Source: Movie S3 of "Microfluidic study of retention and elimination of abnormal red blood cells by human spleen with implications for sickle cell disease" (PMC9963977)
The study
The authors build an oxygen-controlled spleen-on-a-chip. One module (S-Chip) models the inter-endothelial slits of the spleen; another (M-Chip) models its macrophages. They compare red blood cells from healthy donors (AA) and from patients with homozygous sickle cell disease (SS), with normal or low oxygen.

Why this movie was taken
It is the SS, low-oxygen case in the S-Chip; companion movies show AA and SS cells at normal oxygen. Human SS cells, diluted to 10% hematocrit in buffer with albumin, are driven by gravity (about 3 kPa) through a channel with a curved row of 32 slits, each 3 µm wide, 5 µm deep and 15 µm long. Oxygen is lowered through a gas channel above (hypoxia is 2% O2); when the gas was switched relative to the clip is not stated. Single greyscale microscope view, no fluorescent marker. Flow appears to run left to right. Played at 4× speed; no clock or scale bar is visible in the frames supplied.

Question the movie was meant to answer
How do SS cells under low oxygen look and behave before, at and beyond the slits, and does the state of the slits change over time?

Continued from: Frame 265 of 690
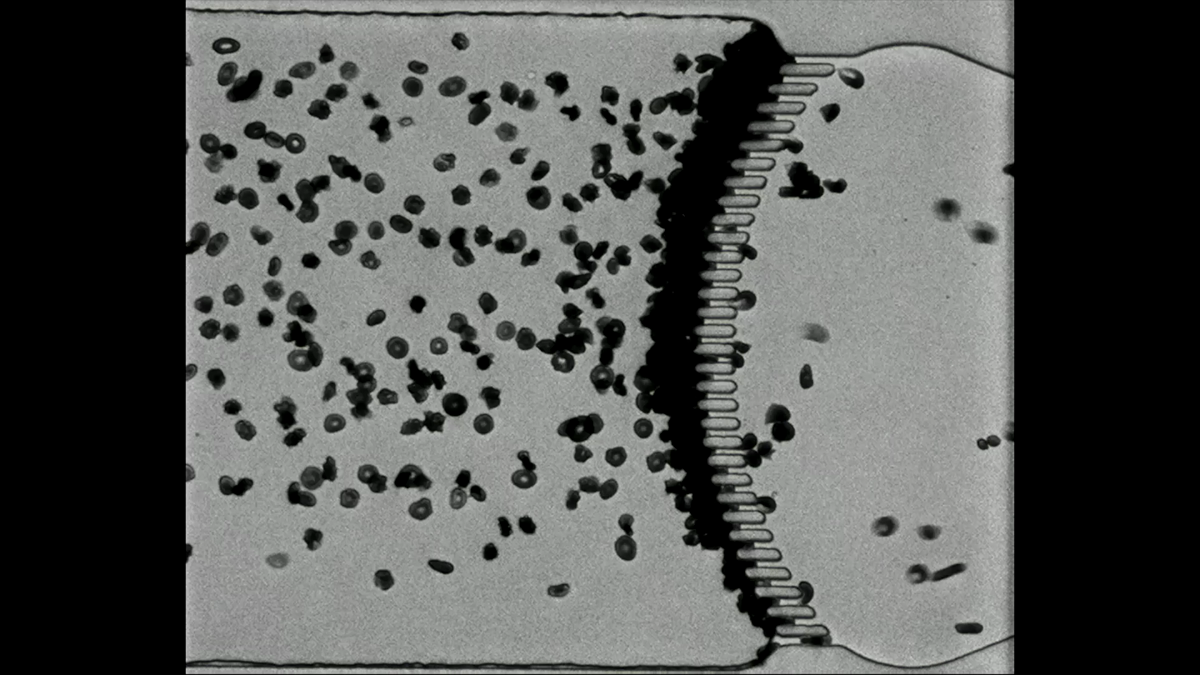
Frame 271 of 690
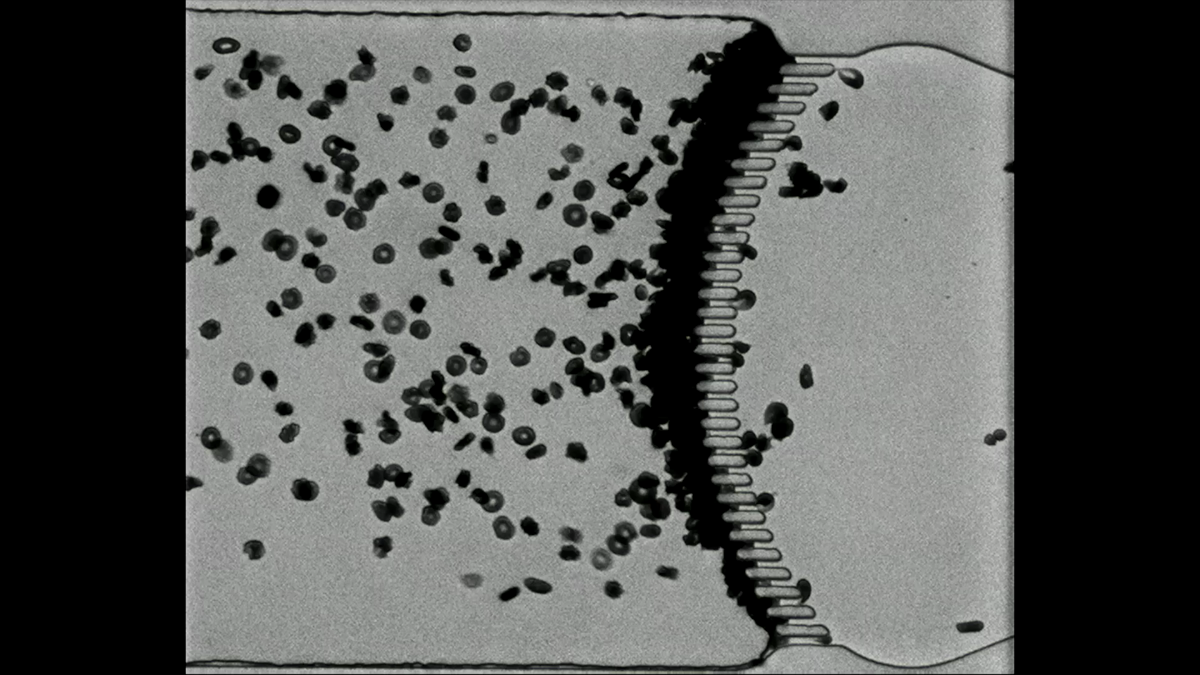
The flow through the obstructed row has picked up, most likely because the lowest slit has cleared. The elongated body at its exit is gone, so that cell probably finished its deformed passage and washed away. With that resistance removed, SS cells upstream now advance about two diameters in the upper and middle channel and nearly four in the lower part, against one to two before. Several in the lower half slant down toward that corner, as they did when the first bypass carried flow. They stay sharp, so this is a partial relief; the rest of the plug holds.

All the drifting cells beyond the slits, including the rod-like one with its three neighbours, have left, and no new ones have replaced them. The slit may be passing mainly buffer until the next cells reach it, or cells may have crossed unseen between frames. The teardrop and most exit cells hold despite the faster flow, favouring firm adhesion or trapped tails. Smooth discs and spiky cells still arrive together, with no cell seen to sickle.

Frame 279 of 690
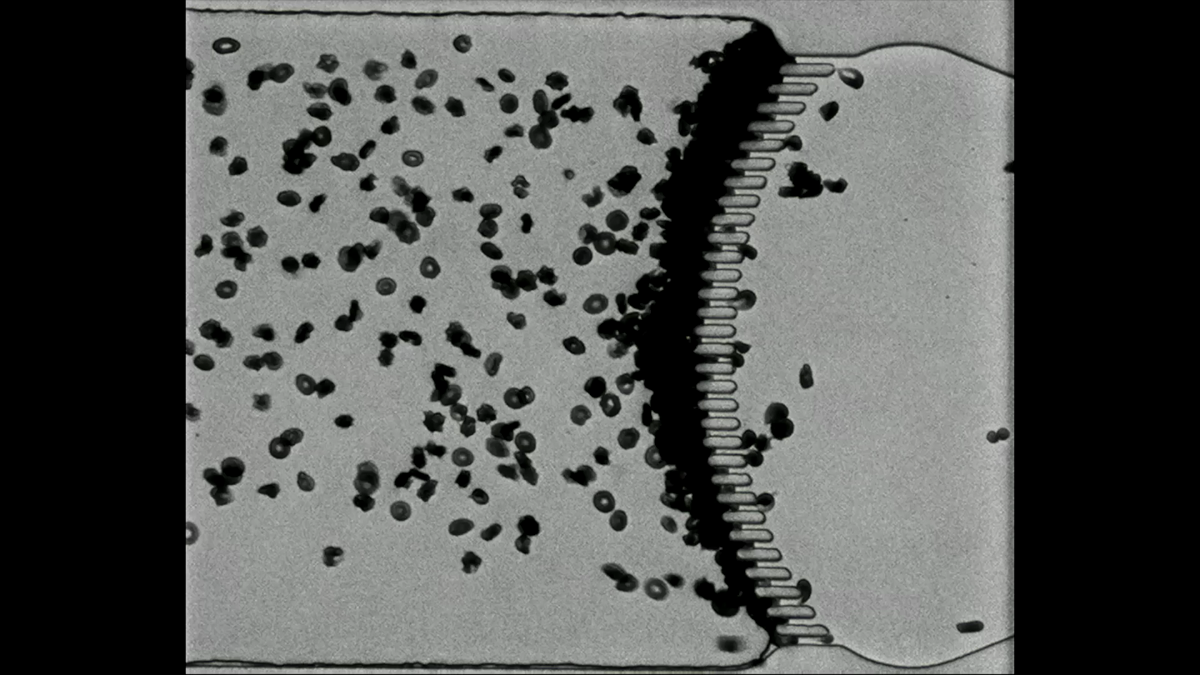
The lowest slit is still carrying the recovered flow, and it is drawing SS cells back toward it. One cell near the corner is smeared by motion while nearly all others stay sharp, so fluid is funnelling locally through this low-resistance path. Dark material now lies in or at the exit of that slit, probably cells in transit, supporting the earlier inference that it had cleared.

Two irregular cells that can probably be followed along the lower channel advanced about four diameters, so the faster flow has persisted. It also brings its own threat: several cells have settled on the plug face just above the open slit, narrowing its approach much as before earlier closures.

The upper and middle plug holds, no new free cells appear downstream, and the teardrop and other exit cells remain. Several upstream cells stay fixed despite the flow, favouring wall adhesion. Pale-centred discs still arrive beside spiky cells, with no visible sickling transition.

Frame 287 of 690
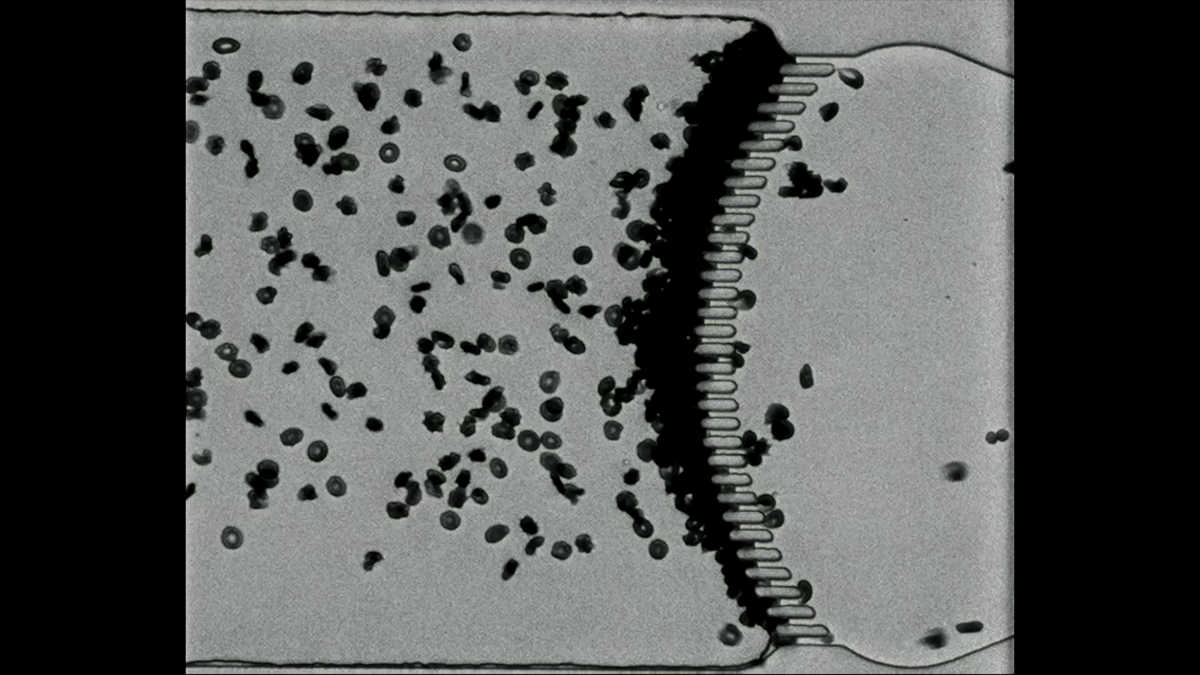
The lowest slit is passing SS cells but losing flow. The cells that had settled above it, and a small group approaching along the bottom, have gone, and the corner plug is slimmer. They probably squeezed through, although some may have packed into it, so the narrowing I noted did not build up. Two blurred cells have appeared well downstream, and another sits at a lower-middle exit, so passage is not confined to the corner.

Yet upstream cells advanced only about two diameters, half the previous rate. A pale-centred cell at the corner is now sharp where the last one there was smeared, suggesting the slit is partly obstructed again, perhaps by a cell inside it. The middle plug is gaining cells on its face.

The rod-shaped cell lodged near the lower outlet has kept its place through these surges, so it is firmly attached. Upstream, a wall-held star-shaped cell keeps its spikes, so it had already taken this shape and is not changing now.

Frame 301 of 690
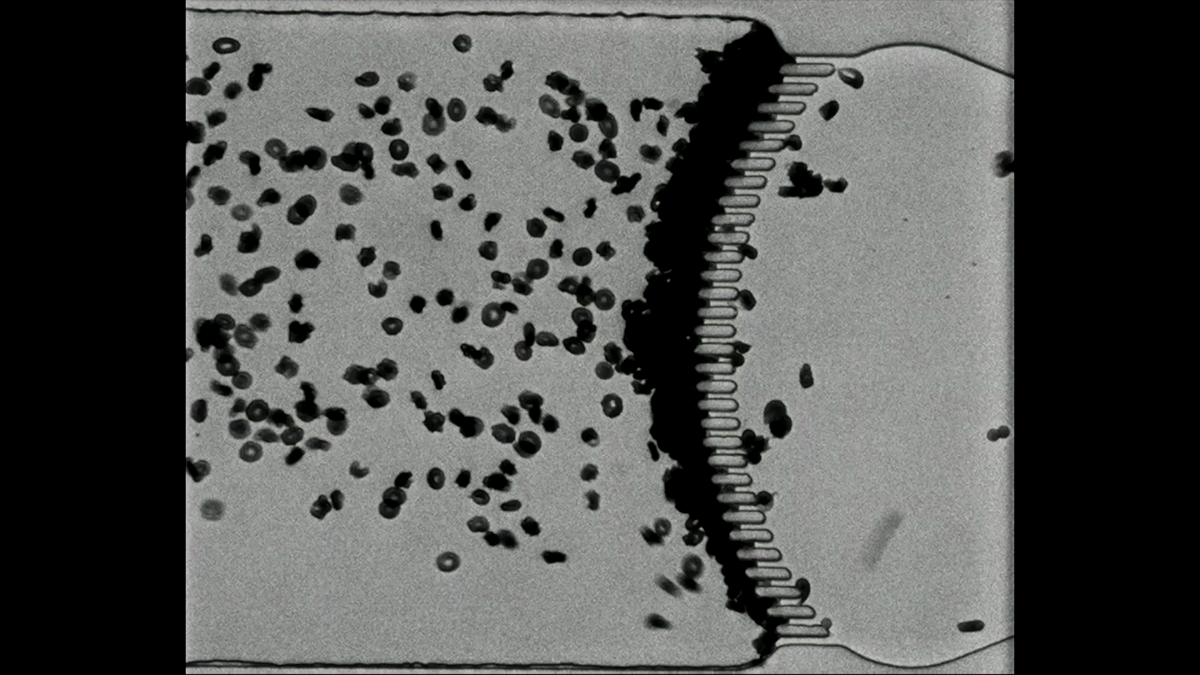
The lower corner has recovered flow, so the decline I noted last time was brief. Dark material first filled the entrance to the lowest slit, yet passage did not stop. SS cells approaching the lower part of the plug are now smeared and slant downward, while most cells farther upstream stay sharp. Beyond the slits, a short blur was followed by a longer streak, angled as expected for cells leaving the lower slits, so cells are passing faster there. The dark mass could be loosely packed cells in transit, or a neighbouring slit may have yielded; its thickness alone does not show that the path is shut.

One lower-middle exit cell has gone, probably released, and a small rounded body has held at the lowest exit, either a cell tip or a fragment. The teardrop and most other exit cells remain. One of them, a rounded cell hanging at a mid-row exit, has turned dark and diamond-shaped without leaving its slit. That is what polymer growing inside a held cell would do, though a twist on its tether could also sharpen it. Upstream, an angular wall-held cell kept its shape as smooth and spiky cells passed.

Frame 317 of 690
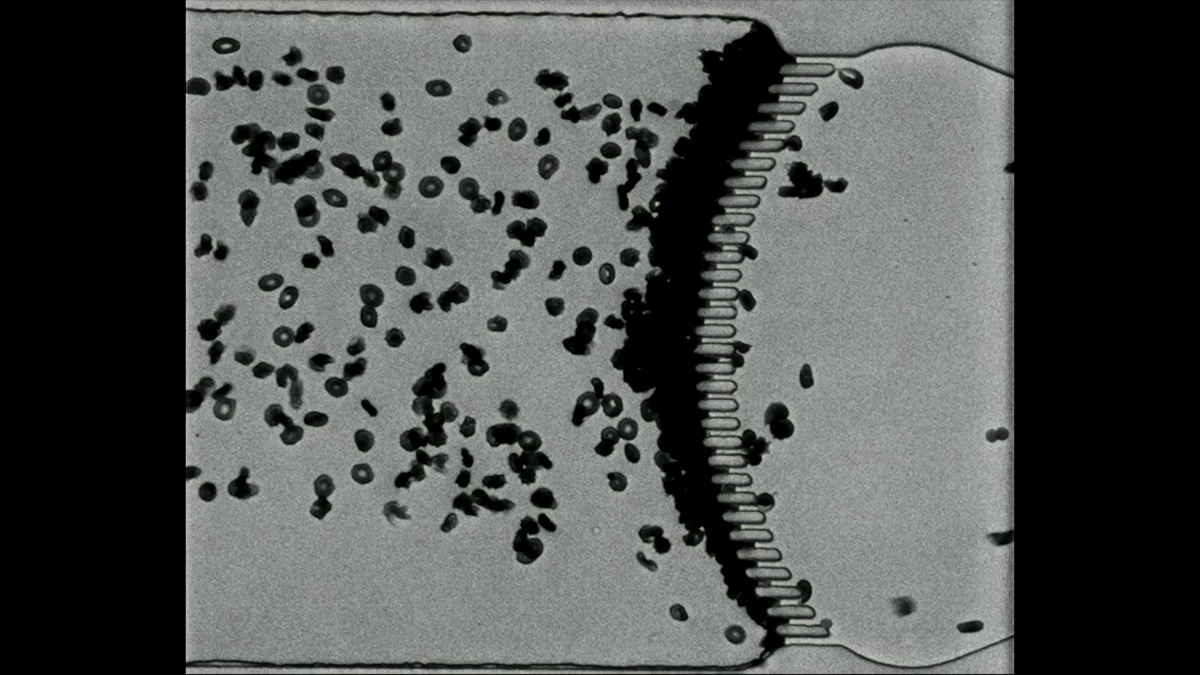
The lowest slit has gone through another full cycle: it cleared, carried fast flow, then clogged again. The dark material at its entrance washed away, exposing the bare channel corner, while SS cells streaked down toward it and a streak left through the lower outlet. That supports the earlier idea that this mass was loosely packed cells in transit. By the end, cells fill the entrance again, and a nearby pale-centred disc and its neighbour are sharp rather than smeared, so local flow has dropped. Probably the faster flow itself delivers the cells that reclog the slit. A short blur beyond the lower exits shows recent or continuing slow passage.

The rest of the plug holds, and its middle bulge gains a few cells. The teardrop, most exit cells, the downstream rod and a downstream pair stay through the surge, favouring firm attachment. Upstream, denser groups could be sticking together or overlapping in depth. Smooth and spiky cells still coexist, with no sickling transition visible.

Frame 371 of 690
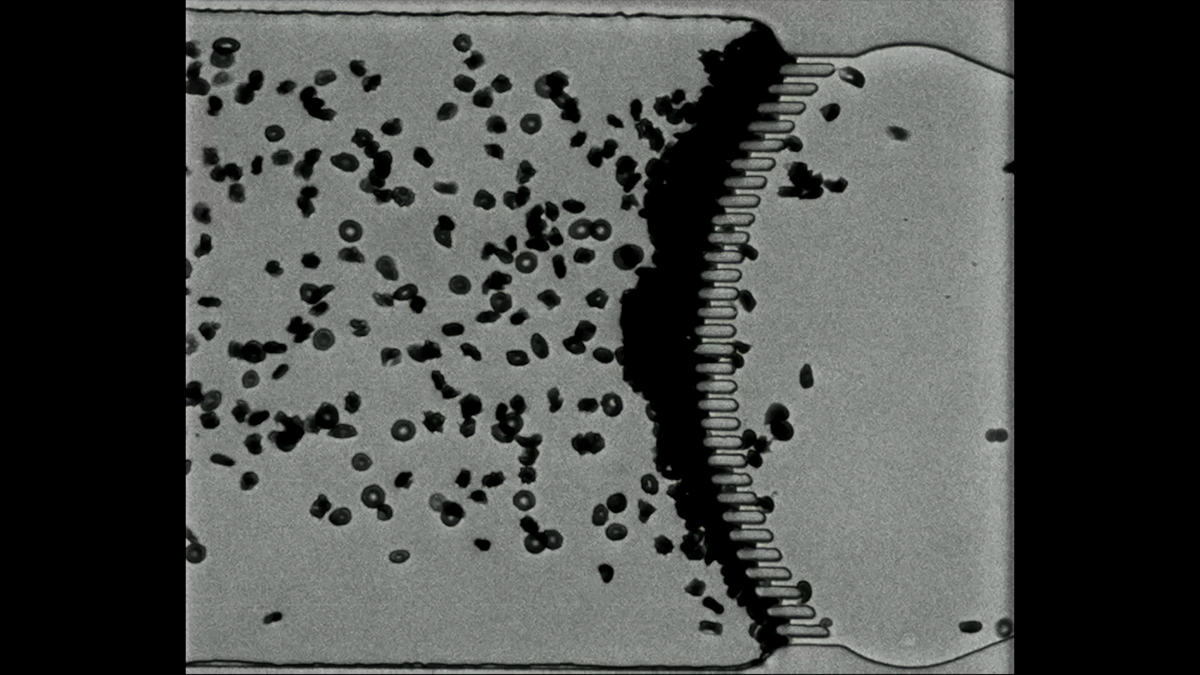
The lowest slit went through another brief opening, and the row is obstructed again. With the corner clogged, SS cells upstream crept forward by about a cell diameter at a time. The corner then cleared: cells nearby smeared as they turned down toward it, several long streaks left the lower exits, and upstream movement quickened. Almost at once new cells refilled the entrance and advance fell back to about one diameter. This repeat strengthens the idea that each surge delivers its own replacement plug.

Slow leakage continues elsewhere. Blurred cells appeared first beyond the lower-middle slits, later beyond the middle and upper ones, so the thick plug remains permeable in places. A pale-centred cell now at the lower outlet probably passed recently and kept or regained its disc shape. The upper plug face has gained cells.

Held cells are changing shape in place. The teardrop has begun to fold, its pale centre narrowing to one side. A pale-centred oval held near the lower plug face darkened and is growing a point. Both stay attached, so replacement is unlikely; polymerising haemoglobin is the likelier cause, with turning in the flow a weaker alternative. Many discs beside them stay smooth.

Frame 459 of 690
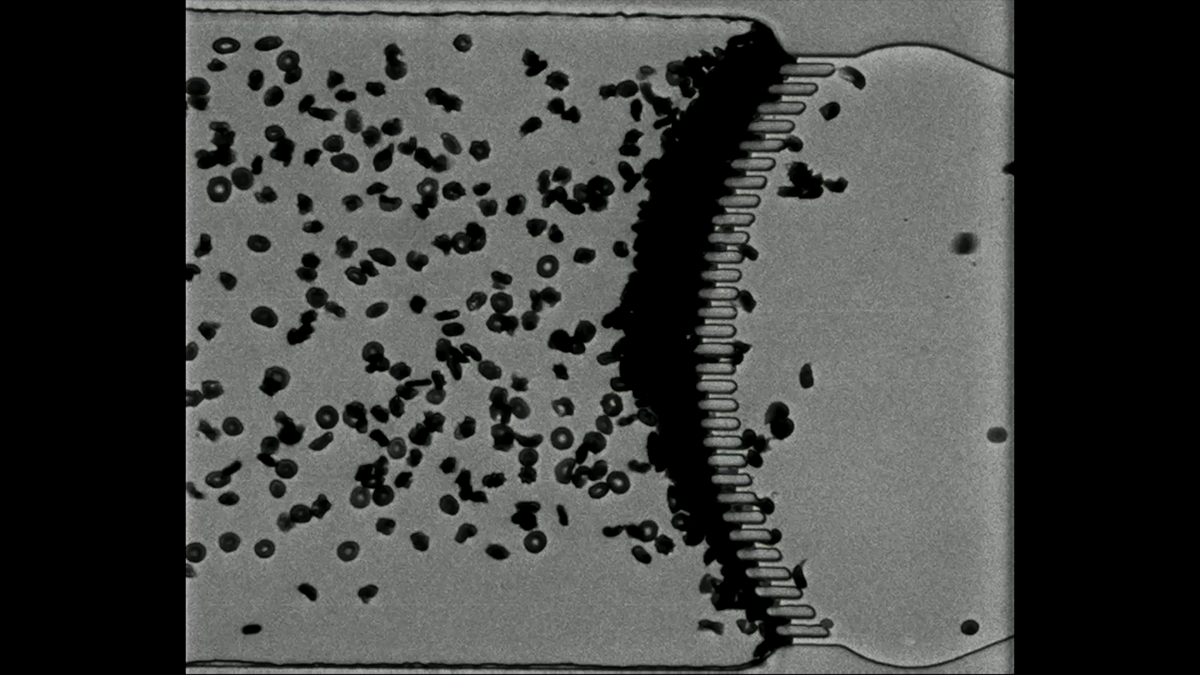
No bypass opens at the weak corner over this longer stretch, and SS cells upstream advance only about one diameter at a time. Flow quickened briefly twice, to two diameters or more, and one cell shot out by the lowest slits and others beyond the upper exits. More cells have settled on the upper face and above the lowest slits, probably making the corner harder to break through. The packed cells also leak singly beyond the lower and middle exits, and a blurred one is now far downstream.

Held SS cells keep sickling or rounding up. The teardrop has bent into a crescent while still tethered by the top slit. A rounded cell at a lower exit became angular; a pointed one then appeared just above, either the same cell pulled outward or its replacement. Near the lower outlet the attached rod has shortened steadily while hardly widening, so it was not a disc seen edge-on: it is rounding into a compact body or standing on end. The touching pair farther out has drawn into one round outline.

Upstream, wall adhesion spreads. About 60 cells now keep their places, roughly half as many again as in the previous stretch, and smooth discs are among them.

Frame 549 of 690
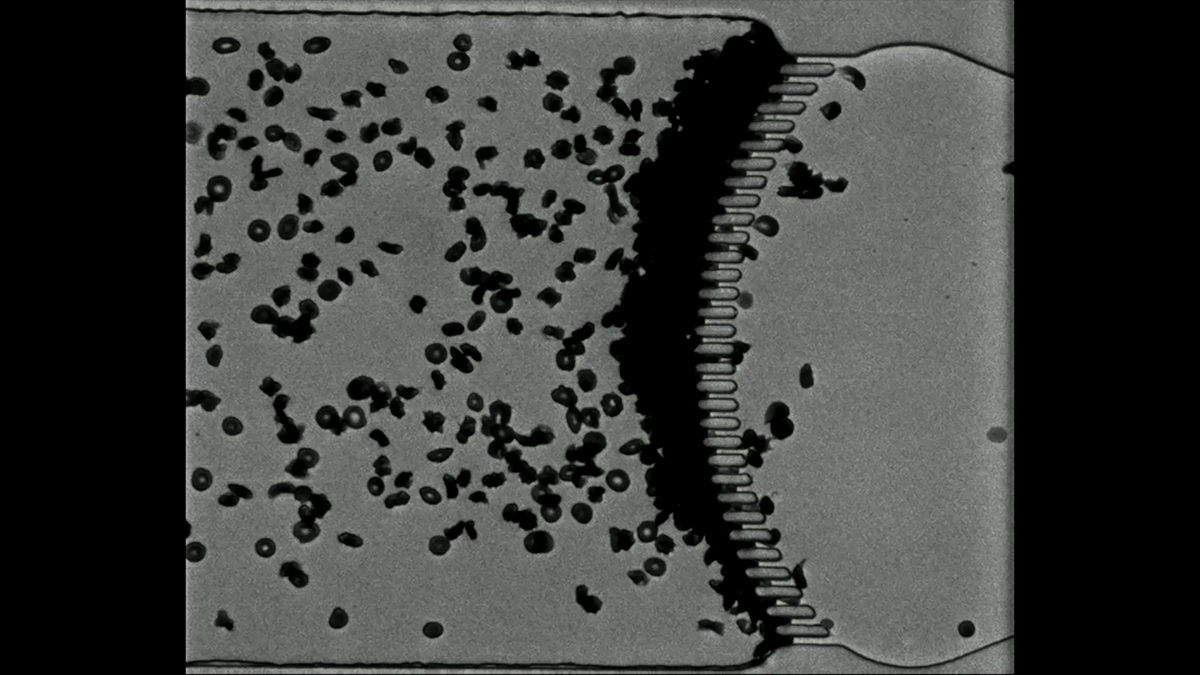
The plug keeps growing and choking off its own flow. A free SS cell along the lower wall crossed about three diameters in one early step, as blurred cells appeared downstream, but under one diameter per step by the end, with no bypass opening. More cells now fill the upper face and the face above the lowest slits. A longer path through packed cells would raise resistance; cell stiffening or a falling pressure head could also contribute.

At a mid-row exit, the angular cell that had hung there rounded up over a few images and then paled steadily in place, while the pillars beside it stayed sharp. The round body far downstream also lost about a third of its absorbance, as other attached cells stayed dark. Defocus or replacement fits this poorly; the cells are probably leaking haemoglobin as their membranes fail. Sickled cells are known to be fragile and prone to lysis (PMC7082402), though light damage is possible here.

Slow leakage persists, and a cell has emerged at an upper-middle exit. The teardrop, now a crescent, and most exit cells hold.

Upstream, about 80 cells are now held, including pale-centred discs, so adhesion does not require a visibly distorted shape. The lower-wall cell changed from rod-like to round as it travelled, indicating tumbling rather than sickling.

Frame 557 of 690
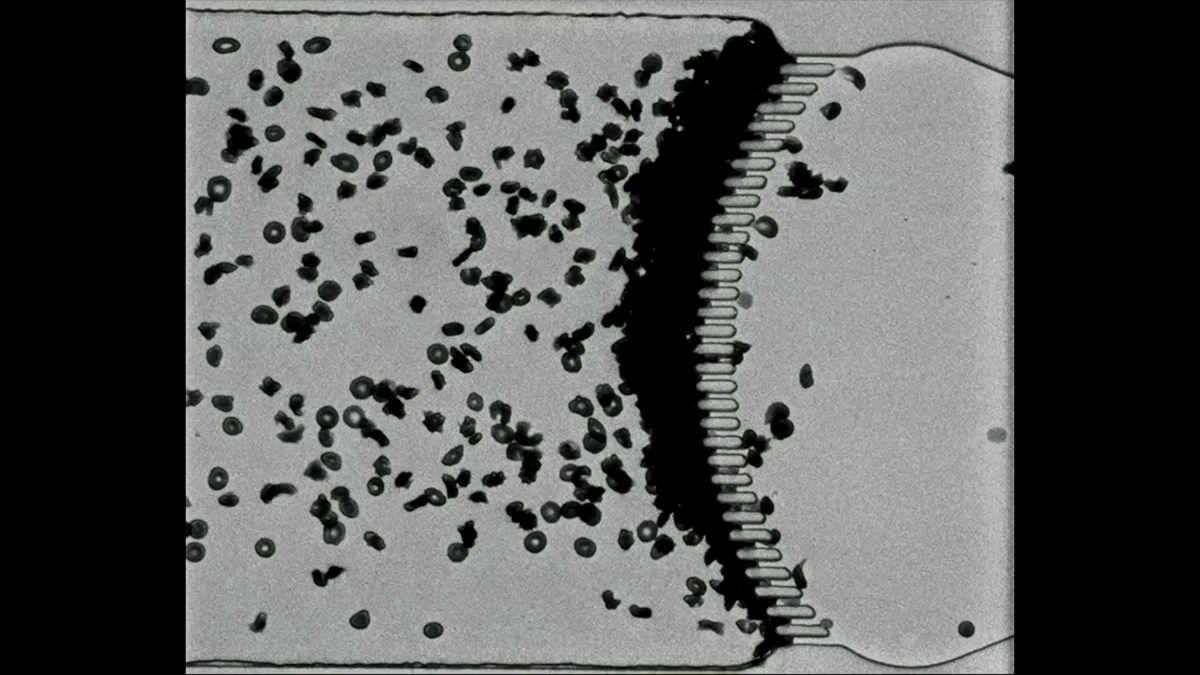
The plug holds and passes almost nothing visible, so SS cells creep toward it only slowly. Free cells near the lower wall advance about one to two diameters, in one step after no visible movement. The brightening then affects the background too, pointing to lighting, exposure or a join in the recording rather than altered haemoglobin; the elapsed time, and so the speed, is uncertain.

The lowest slits stay shut, the plug face barely changes and no new cell appears beyond the row. The pale cells at the mid-row exit and far downstream have not moved, so they are attached. The pillars beside the mid-row cell are as sharp as before, so lost haemoglobin explains its pallor better than poor focus does, although the brighter exposure also flattens contrast in every cell.

Upstream, dozens of cells, including pale-centred discs and the angular cell, keep both place and shape as others pass, so wall adhesion is widespread and not limited to distorted cells. Two touching cells near the lower wall have probably separated, favouring overlap or loose contact over firm sticking. No free or wall-held cell visibly changes shape in this short interval.

